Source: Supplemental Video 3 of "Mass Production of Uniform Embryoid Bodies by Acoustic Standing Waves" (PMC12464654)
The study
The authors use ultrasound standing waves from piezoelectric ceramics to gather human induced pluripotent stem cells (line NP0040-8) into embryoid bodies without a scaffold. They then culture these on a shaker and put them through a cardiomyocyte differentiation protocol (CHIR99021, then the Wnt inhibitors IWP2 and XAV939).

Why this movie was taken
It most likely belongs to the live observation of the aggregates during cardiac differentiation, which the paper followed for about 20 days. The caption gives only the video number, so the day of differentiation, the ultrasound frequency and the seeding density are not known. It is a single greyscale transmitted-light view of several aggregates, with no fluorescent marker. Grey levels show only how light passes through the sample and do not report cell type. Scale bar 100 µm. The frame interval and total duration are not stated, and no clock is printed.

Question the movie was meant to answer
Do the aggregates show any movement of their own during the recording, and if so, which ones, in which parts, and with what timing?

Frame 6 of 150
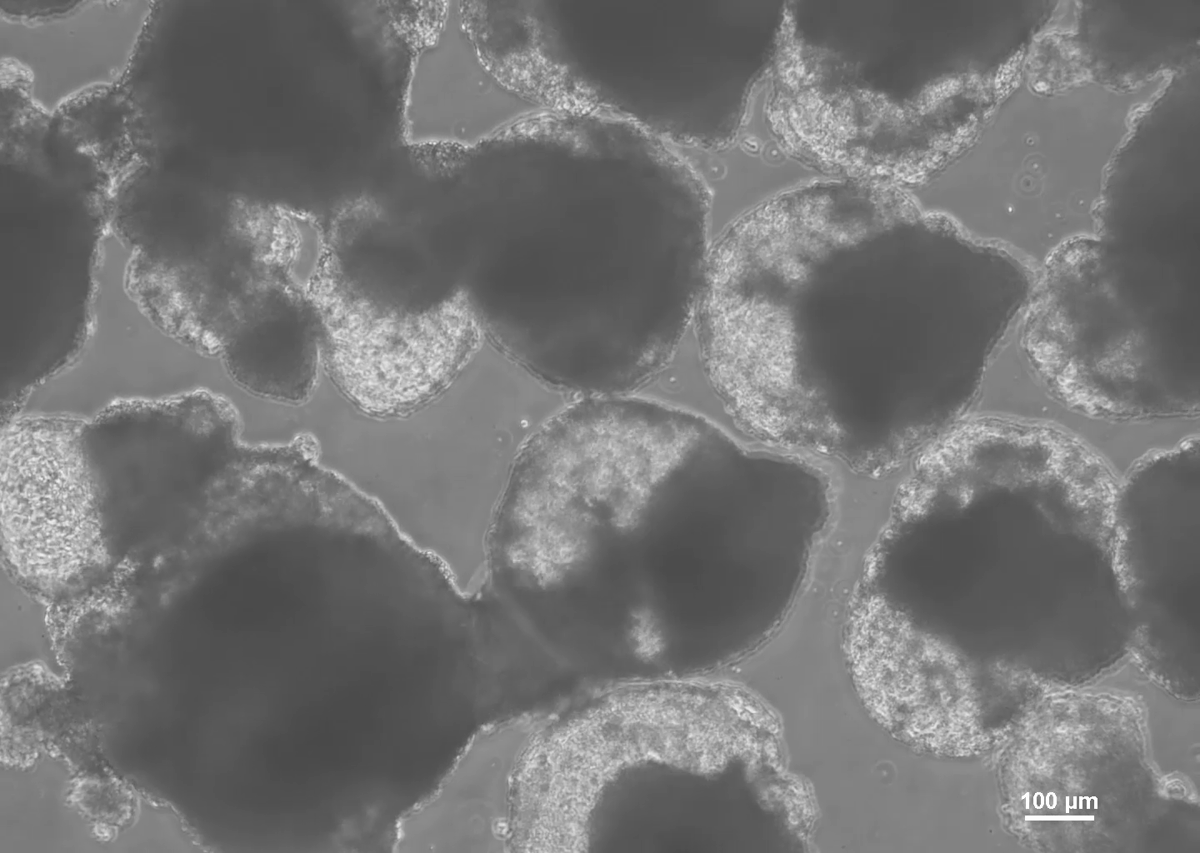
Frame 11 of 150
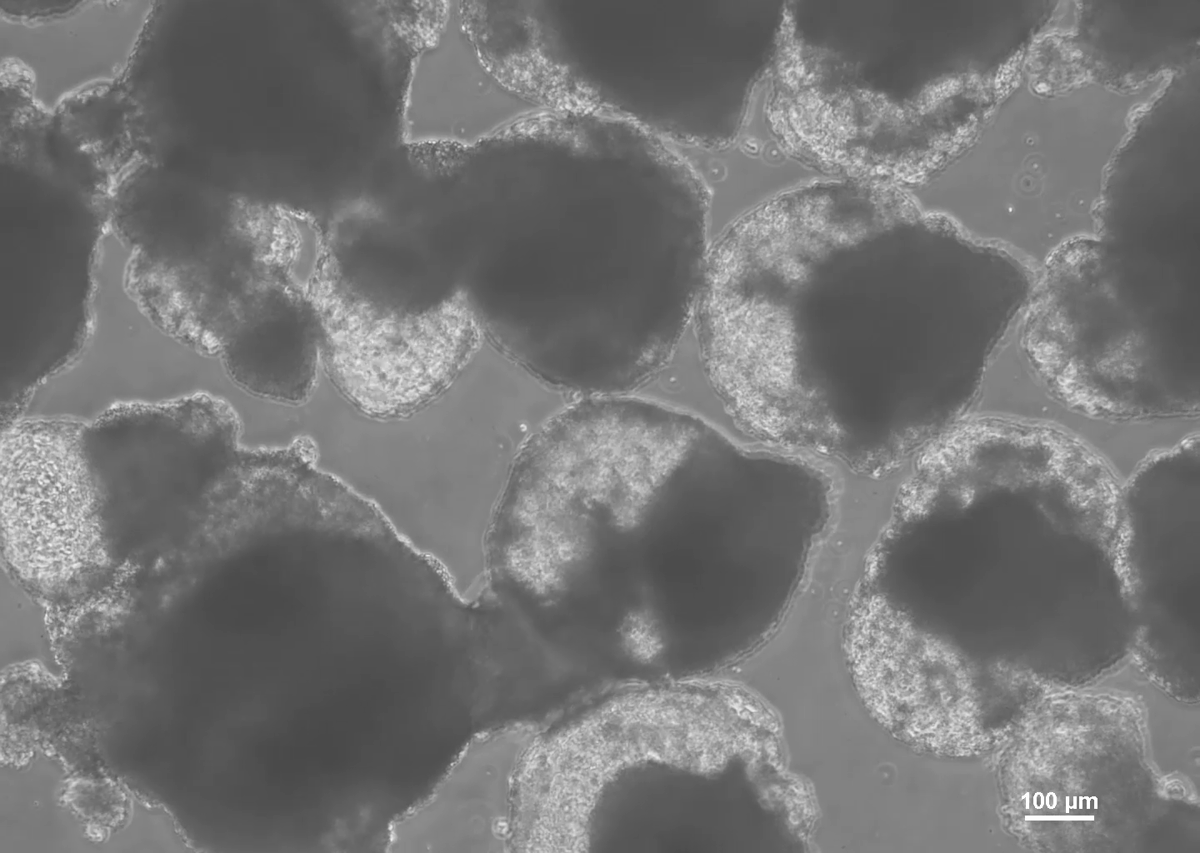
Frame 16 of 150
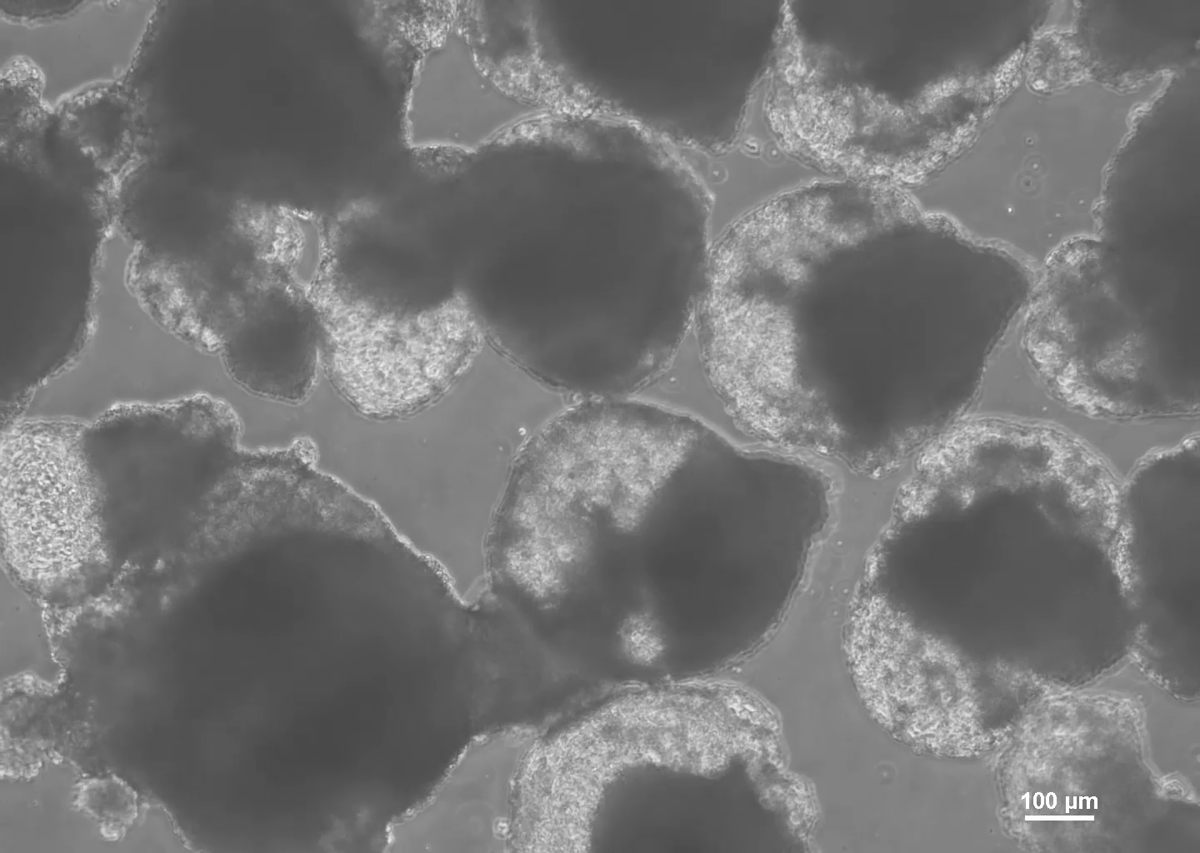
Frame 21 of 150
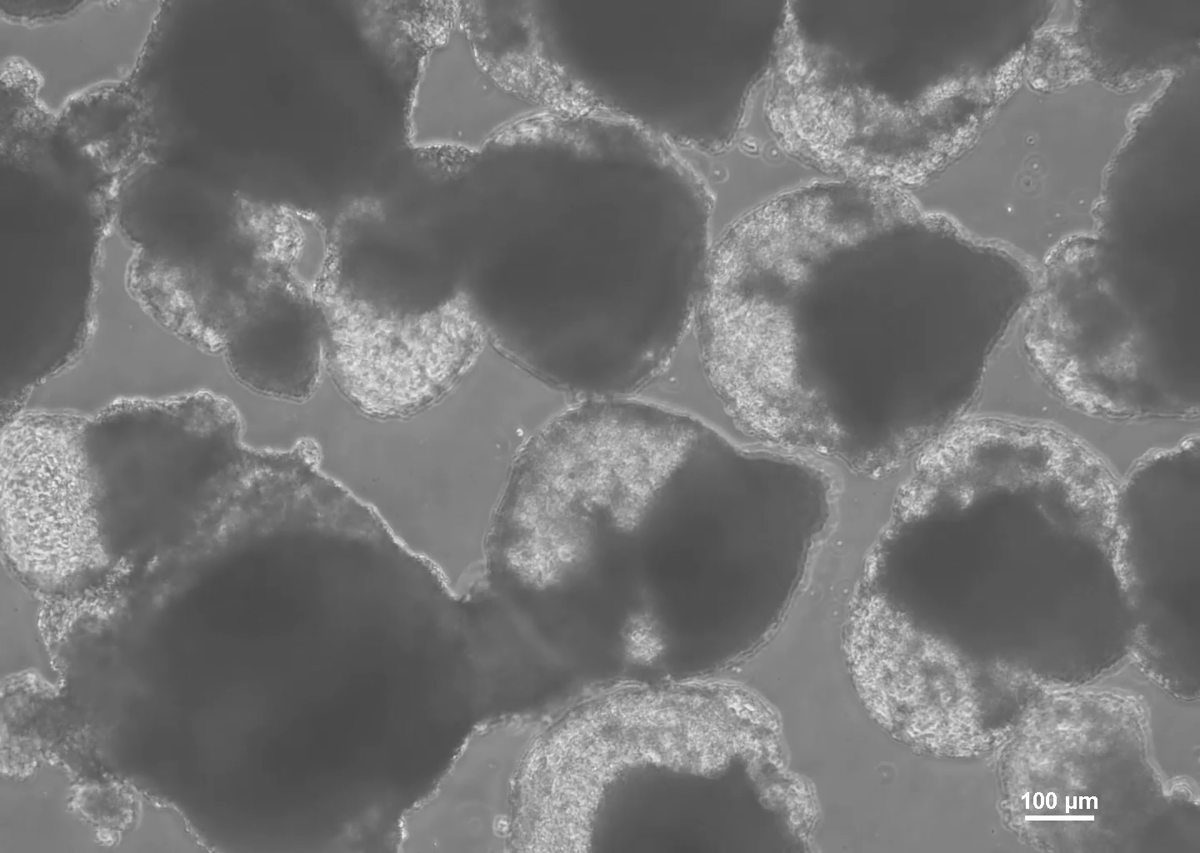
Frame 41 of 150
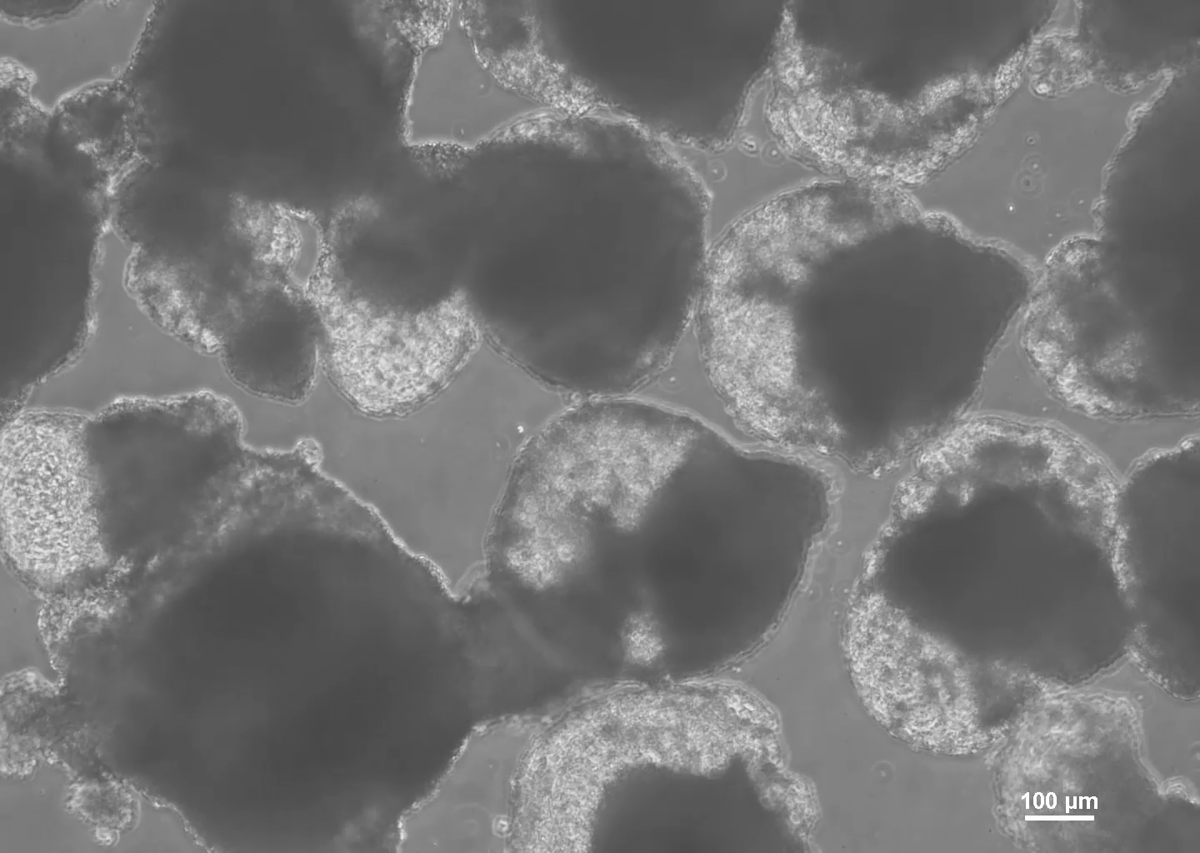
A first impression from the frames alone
The patch inside the central aggregate is squeezed once per beat of the large mass, several frames late, so part of the partner may follow that beat 1:1. Seen in the close-ups: the patch is narrow at frames 5-6, 22-26, 43, 64, 86, 124 and 145, and rounder at 13-18, 30-35, 52-60, 73-77, 94, 111-115 and 132-137. The narrow frames fall about 4-8 frames after each notch retreat of the large mass (18, 38, 58, 78, 118, 138), whether the central core is relaxed (22, 64, 86, 124) or contracted (145). The notes recorded only that the patch barely moves at the moment of retreat, and the summary concluded that excitation probably does not cross the bridge. Inference: bridge-side tissue of the central aggregate may be excited on every beat after a junction delay, while the dense core keeps its own 47-48 frame rhythm. That would be partial coupling with a block deeper inside the aggregate. Slow elastic squeezing by the large mass is the main alternative.

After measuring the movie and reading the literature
Beating neighbour shades a bright patch, no squeeze
A small bright spot in one heart-cell clump seems pinched at every beat of its joined neighbour, but the change fits dark tissue dimming its left side over mostly still detail better than a squeeze in all 8 beats, so the spot gives no separate evidence that the beat spreads into the second clump.

The decisive tests, calcium or voltage imaging across the join and a focal series, cannot be run on this movie. What follows concerns motion and light only, in one patch followed over 8 beats.

Two joined heart-cell aggregates beat at different rates: a large left mass every 20 frames and the core of a central aggregate about every 46-47. The first reader saw a bright patch near the bridge narrow several frames after each large-mass beat, and asked whether the partner's bridge side follows 1:1.

The narrowing is real on 8 of 8 beats, whatever the core is doing. The scale bar is still and the codec cycle is 14 frames.

It is better described as shading than squeezing. The left edge moves 11-16 px, while on the three quiet-core beats the right edge moves 0.3-0.5 px. On the other five it moves 2-4 px, when the core itself is contracting or relaxing. A model that dims a fixed texture from the left beats a linear squeeze on 8 of 8 beats, and six of the eight need no squeeze at all. Fine texture keeps one common position across the patch on five of eight beats. Controls on two beats show that the method would have found a real squeeze.

Some results go the other way. Unfiltered matching shifted parts of the left half by 5-9 px. Match scores on the dimmed side are low, frames 5 and 105 contain outlying matches, and frame 145 separates the models poorly, 9.9 against 11.3 grey levels. A small true deformation is therefore possible.

The delay does not mark a junction. The patch edge peaks at +6.46 frames, with the bridge rim's sideways motion (+6.52) and the mass rim's vertical motion (+6.78). Bridge displacement predicts it without lag (R2 0.972, six beats). However, the edge rises about four frames after the notch and the bridge's vertical motion, and mass-rim motion alone fits better at lag 4 than lag 0. The fair statement is that the patch shows no delay beyond the late sideways movement of the bridge itself.

I infer dark bridge tissue moving with the large mass over a transparent gap. Its focal plane and owner are untested, so an excited rim of the partner is not excluded, only unsupported.

No other movie has such a patch; Videos 1 and 2 show neighbours with different rates. The paper reports only regular beating. Delay and block in fused cardiac spheroids are already known from voltage mapping (PMC5929561), leaving only a caution about bright-field reading as new.

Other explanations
(a) Passive elastic squeeze by the large mass, about 11%. For: unfiltered shifts, low left-side match scores, imperfect beats 5, 105 and 145. Against: squeeze fits worse on 8 of 8; combined fit chooses 0-2 px.
(b) Bridge-side tissue of the central aggregate excited 1:1 after a delay, with block before the core, about 7%. For: the moving edge is at the join; it rises about 4 frames after the notch and the bridge's vertical motion. Against: bridge x and mass-rim y rise equally late, so the delay is not specific to the partner, and on quiet-core beats the far side of the patch moves no more than 0.5 px. This rival can coexist with a shutter if the veil belongs to the partner.
(c) Codec, stage or focus artefact, about 2%. Against: static scale bar, 14-frame codec cycle, local effect on 8 of 8 beats.

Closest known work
Nearest: PMC5929561 (opened by passage): fused cardiac spheroids in which action potentials cross a fibroblast spheroid with a long step delay (about 102 ms), with block inside it in 9 of 35. Same: delay or block within joined cardiac aggregates, the idea the first reader proposed. Differs: voltage mapped directly; this movie has only transmitted light.
PMC12477673 (opened by passage): engineered heart tissue intermittently entrained by rabbit myocardium at 2:1 to 4:1, by calcium. Differs: host-graft setting.
PMC8313529 (opened by passage): compressed spheroid pairs synchronise mechanically. Differs: here the joined aggregates stay at different rates.
PMC10643565 (search abstract only, not opened): says 2D methods are ill-suited to 3D contractility, in line with the projection problem here.
What is left as new: no biology, only the caution that a bright-field patch at a join can be shaded by moving tissue. I did not find this exact effect in seven searches.

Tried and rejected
Codec or stage motion rejected. Dense flow and divergence maps were unreliable in featureless dark tissue, so active contraction could not be located. Unfiltered patch matching gave inconsistent shifts of 0-9 px on the left; this went against the shutter reading and led to high-pass matching with synthetic controls and model fits on all 8 beats. Mass rim plus notch also fits at zero lag (R2 0.949), but mass rim alone prefers lag 4, and any periodic predictor can fit a periodic signal, so regressions are supporting only. Core rhythm as the cause was rejected by period. A check failed on a library argument.

